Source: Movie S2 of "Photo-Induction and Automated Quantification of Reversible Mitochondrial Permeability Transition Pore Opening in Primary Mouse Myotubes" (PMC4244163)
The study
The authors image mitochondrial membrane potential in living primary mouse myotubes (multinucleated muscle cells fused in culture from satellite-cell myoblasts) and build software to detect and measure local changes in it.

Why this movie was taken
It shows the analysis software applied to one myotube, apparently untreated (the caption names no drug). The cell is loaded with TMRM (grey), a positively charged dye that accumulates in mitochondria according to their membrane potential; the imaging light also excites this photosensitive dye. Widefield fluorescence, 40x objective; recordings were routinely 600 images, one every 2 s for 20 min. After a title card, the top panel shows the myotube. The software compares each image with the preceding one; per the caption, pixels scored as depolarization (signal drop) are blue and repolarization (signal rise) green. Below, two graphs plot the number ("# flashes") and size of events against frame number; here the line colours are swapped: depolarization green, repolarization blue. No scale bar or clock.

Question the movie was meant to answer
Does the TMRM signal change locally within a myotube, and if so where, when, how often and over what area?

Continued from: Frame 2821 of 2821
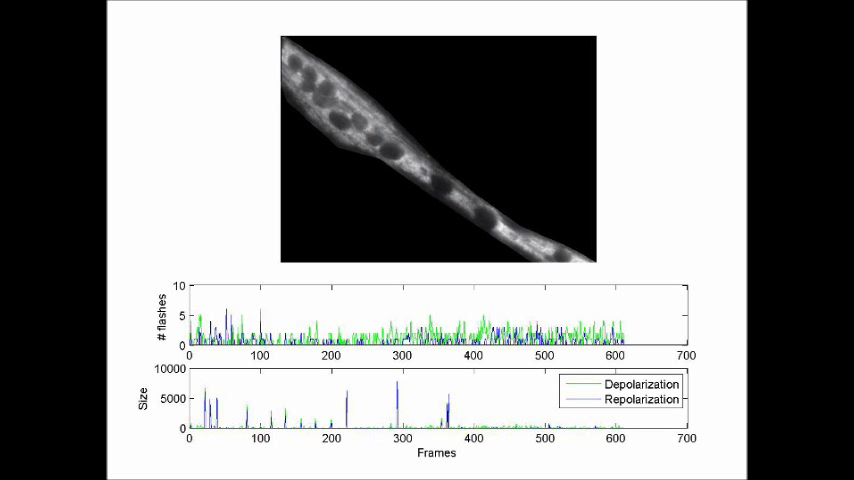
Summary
A myotube's respiratory chains pump protons out of the mitochondrial matrix, creating the voltage that drives ATP synthesis and retains TMRM. In this cell, about twelve nuclei share cytoplasm filled with lengthwise, TMRM-loaded mitochondria. Small groups began losing signal by the second image (at 2 s per image), with five losses scored in one image near 30 s. The first marginal group stayed about a quarter dimmer for roughly 70 s, then recharged. Activity was sparsest between about 4 and 8 min, rose from about 8 to 10 min, and gains were most frequent between about 14 and 18 min. Losses recurred beside the first single-file nucleus, between the first two and beyond the second. The larger discharges typically stayed low for tens of seconds and mostly reversed. Thirteen or so large size spikes, all before about 12.5 min, are not mass voltage shifts: at most of those checked, every cell in the field brightened together, as a focus or lamp change would cause. The cell's raw TMRM fell smoothly by about 29%, like its neighbours, which the rescaled display hides; bleaching is the likeliest cause. No general collapse occurred.

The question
Largely answered. TMRM changes locally, in patches usually smaller than a nucleus, beside nuclei (frame 511), between them (frames 1421 to 1531) and along the margin (frames 216 to 366), while the rest of the cell stays loaded. Changes start within seconds and continue to the end, typically zero to five losses per image, with fewer gains. In the unprocessed companion recording of the same cell, 59 of 63 scored losses of at least 12% (some from one site scored twice) recovered most of the drop within 2 min, typically about 45 s after the fall. Only about three in ten of the larger marks were that deep, against 1% of random patches, so many marks are small dips or noise. Frames 883 and 1237 differ: the scatter at 883 should be excluded, while 1237 is a small local loss. Reversibility is well supported, although organelles were not followed individually. The movie does not show whether light or pore opening is the cause: in mouse muscle fibres, similar depolarizations accompany superoxide flashes that are independent of the pore and occur without dye [PMC2946926].

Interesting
1. Two nuclei move within the cell. The last clustered and first single-file nuclei advance along the axis by about a quarter of a nuclear diameter beyond the drift shared by most other nuclei and cells (frames 211 to 2821), and the cluster spreads slightly; fairly sure. Kinesin sits at the ends of nuclear chains in human myotubes [PMC6775114], but local stretching could also do it. Nuclear and membrane labels with microtubule or kinesin inhibition would test this, and show whether displaced cytoplasm creates false flashes.

2. A small dim spot persists from the first image beside the first single-file nucleus, where losses recur. It could be a vacuole, lipid droplet or lastingly depolarized mitochondria that sensitize their neighbours; the persistence is certain, the cause is not. A potential-independent mitochondrial label plus a lipid dye would distinguish these.

3. Scored depolarizations outnumber repolarizations although most larger losses recover. The fall is often a step of a few seconds while the rise takes about 14 s, so image-to-image scoring probably misses much of the recovery; moderately sure. Between the first two single-file nuclei recovery is still incomplete at the end, perhaps an early sign of lasting failure. Longer recording at lower light and with cyclosporin A would test that and pore involvement.

